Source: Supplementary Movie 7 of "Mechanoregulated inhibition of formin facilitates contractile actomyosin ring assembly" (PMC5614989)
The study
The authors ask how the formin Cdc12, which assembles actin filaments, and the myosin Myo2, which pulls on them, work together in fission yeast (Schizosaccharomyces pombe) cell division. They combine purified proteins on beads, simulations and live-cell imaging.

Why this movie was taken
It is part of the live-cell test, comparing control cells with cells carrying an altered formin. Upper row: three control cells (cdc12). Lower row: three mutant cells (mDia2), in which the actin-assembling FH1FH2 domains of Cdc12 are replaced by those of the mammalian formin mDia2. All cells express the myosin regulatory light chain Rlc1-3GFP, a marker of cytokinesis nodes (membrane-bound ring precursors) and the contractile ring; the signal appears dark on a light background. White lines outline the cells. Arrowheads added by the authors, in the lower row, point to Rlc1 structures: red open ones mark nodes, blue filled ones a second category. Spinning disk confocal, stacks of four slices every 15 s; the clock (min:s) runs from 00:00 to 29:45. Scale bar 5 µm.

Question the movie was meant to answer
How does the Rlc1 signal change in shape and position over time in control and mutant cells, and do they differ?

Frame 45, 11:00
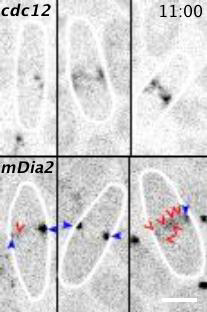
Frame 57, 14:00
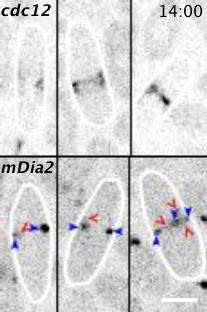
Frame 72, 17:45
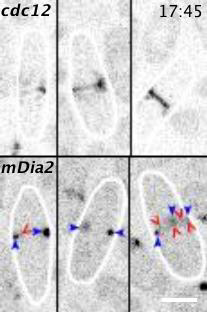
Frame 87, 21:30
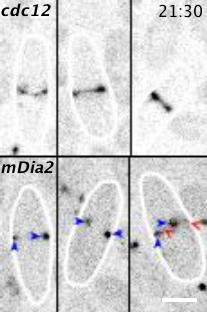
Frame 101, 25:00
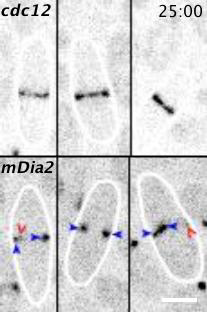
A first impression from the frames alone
A control cell passes through a one-sided clump and rescues it into a ring. Frames: Rlc1 compacts into one dense cortical spot by about 15:00, facing only faint nodes. From 18:00-18:30 patches strengthen on the opposite side, the spot stretches inward, a curved line spans the cell by 19:30, and the line is straight by about 23:45. Inference: a clump may be a normal intermediate, and the genotypes may differ in how often or how fast clumps are resolved. Clump arrowheads are drawn only on the mutant row, so this control state was not annotated here. Established: in other work, clumps without alpha-actinin mostly resolve before constriction.

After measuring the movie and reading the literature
One control cell builds its ring one-sidedly first
In one of seven normal dividing yeast cells, myosin packed into a bright spot on one side about three minutes before the other side tightened into a complete ring, but part of the apparent 'sudden rescue' comes from the drawn cell outline covering the other side.

First, the limits. Whether the opposite cortex was truly sparse at the critical time cannot be measured, because the drawn outline covers it, and the stack of four 0.5 um slices leaves part of the ring unseen. The count also speaks against a general claim: the event is found in 1 of 7 distinct control cells.

To divide, a fission yeast cell pulls a broad band of myosin-bearing nodes into a tight ring. In the first control cell Rlc1 compacts into a spot on the right edge at about 15:00. In image columns never covered by the outline, its peak is at least twice the left side's from 15:00 to 18:15, at most 3.6 times, and equal by about 20:30. A line between the edges rises above an off-band null by about 19:00 and strengthens to frame 98.

The 'rescue' is partly an overlay effect. The outline's left edge shifts two pixels inward at frame 65 and back at 73, while debris and a neighbour stay still. When it moves back, the outer left strip jumps from about zero to 4749 in one frame; the unmasked strip beside it rises only from 4816 to 5565, then climbs slowly. The left already carried half to seven tenths of the right's signal, spread along the cell axis, and once uncovered the halves are nearly equal.

The best reading is that two sides of a normal node band condensed minutes apart. The chief rival, a brief mutant-like clump, stays open. An automatic measure applied to both halves of Supplementary Movie 6 finds bright, sustained one-sidedness in 0 of 6 assembling controls and in 7 of 14 mutant structures, lasting 12-54 frames. A matching measure gives this cell 10 frames. It is therefore unusual for a control, though shorter than the mutant cases. Some loss from the spot as the left grows also leaves transfer possible. Dim early unevenness occurs in controls B and E. No mechanism was tested.

The paper contrasts dispersed control nodes with mutant clumps and does not count clumps or their lifetime in controls. These counts fit its genotype difference. They do not support the first reader's idea that clumps are a normal intermediate. Clumps that resolve into rings are known in alpha-actinin mutants, and normal nodes merge into brighter ones. What remains is a single uneven control cell, and a caution that outlines hide cortical signal. Blind, full-depth scoring of many controls would settle it.

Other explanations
(a) A brief, mutant-like clump that a control cell resolves, probability about 0.22 (raised after). For: ratio >=2.5 for 10 frames versus 12-54 frames in 7 of 14 mutant structures and 0 in 6 of 6 other controls. Against: shorter than every mutant run scored; it did not empty the other side. Displayed peak (about 160-185) is below many mutant maxima but overlaps others (158-249), row scaling is unknown and neighbouring dark objects may contribute, so brightness does not decide. (b) Incomplete depth: four slices at 0.5 um steps, less than a full cell depth, so a tilted or partly out-of-view ring could look one-sided; about 0.13, not testable here. Against: the left nodes are in view and axially dispersed. (c) Wholly an outline artefact, about 0.05: it explains the step at frame 73 but not the ratio in never-covered columns. Frame differences, neighbouring-cell signals and debris show no jump.

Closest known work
Nearest: PMC11433389 (opened). Without alpha-actinin Ain1, Myo2 clumps form during coalescence in 54% of rings, last 19.7 +/- 7.2 min and resolve before constriction. Same: clump then uniform ring. Differs: mutant and longer; passages read give no wild-type clump rate. PMC9467510 (opened): wild-type nodes condense into bigger, brighter nodes within 10-12 min; one-sided timing not mentioned in the passages read. PMC5614989 (source, opened): mutant clumps resolve late. Vavylonis 2008 and Laporte 2012 are cited there and were not opened. Left as new: only one control example of strong, brief one-sidedness, and the outline-masking caution.

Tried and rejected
Template match of control cell 1 to Movie 6's top-left cell (0.93) was spurious: time order disagreed; c2 matched in synchrony (0.98), c3 matched at 0.98 in one frame. First axes for cells B and E were too short and redone; an object at (51,11) in a check is label lettering and was excluded. My earlier statement that no Movie 6 control sustained >=2.5 overlooked cell E, which is 2.5 and 3.3 at dim frames 27 and 33; the brightness condition was added in a check. Clump brightness comparison across rows rejected as decisive. The same cell is 1.75x larger here than in Movie 6 but the 5 um bar only about 1.3x longer, so I claim no new lengths in um.

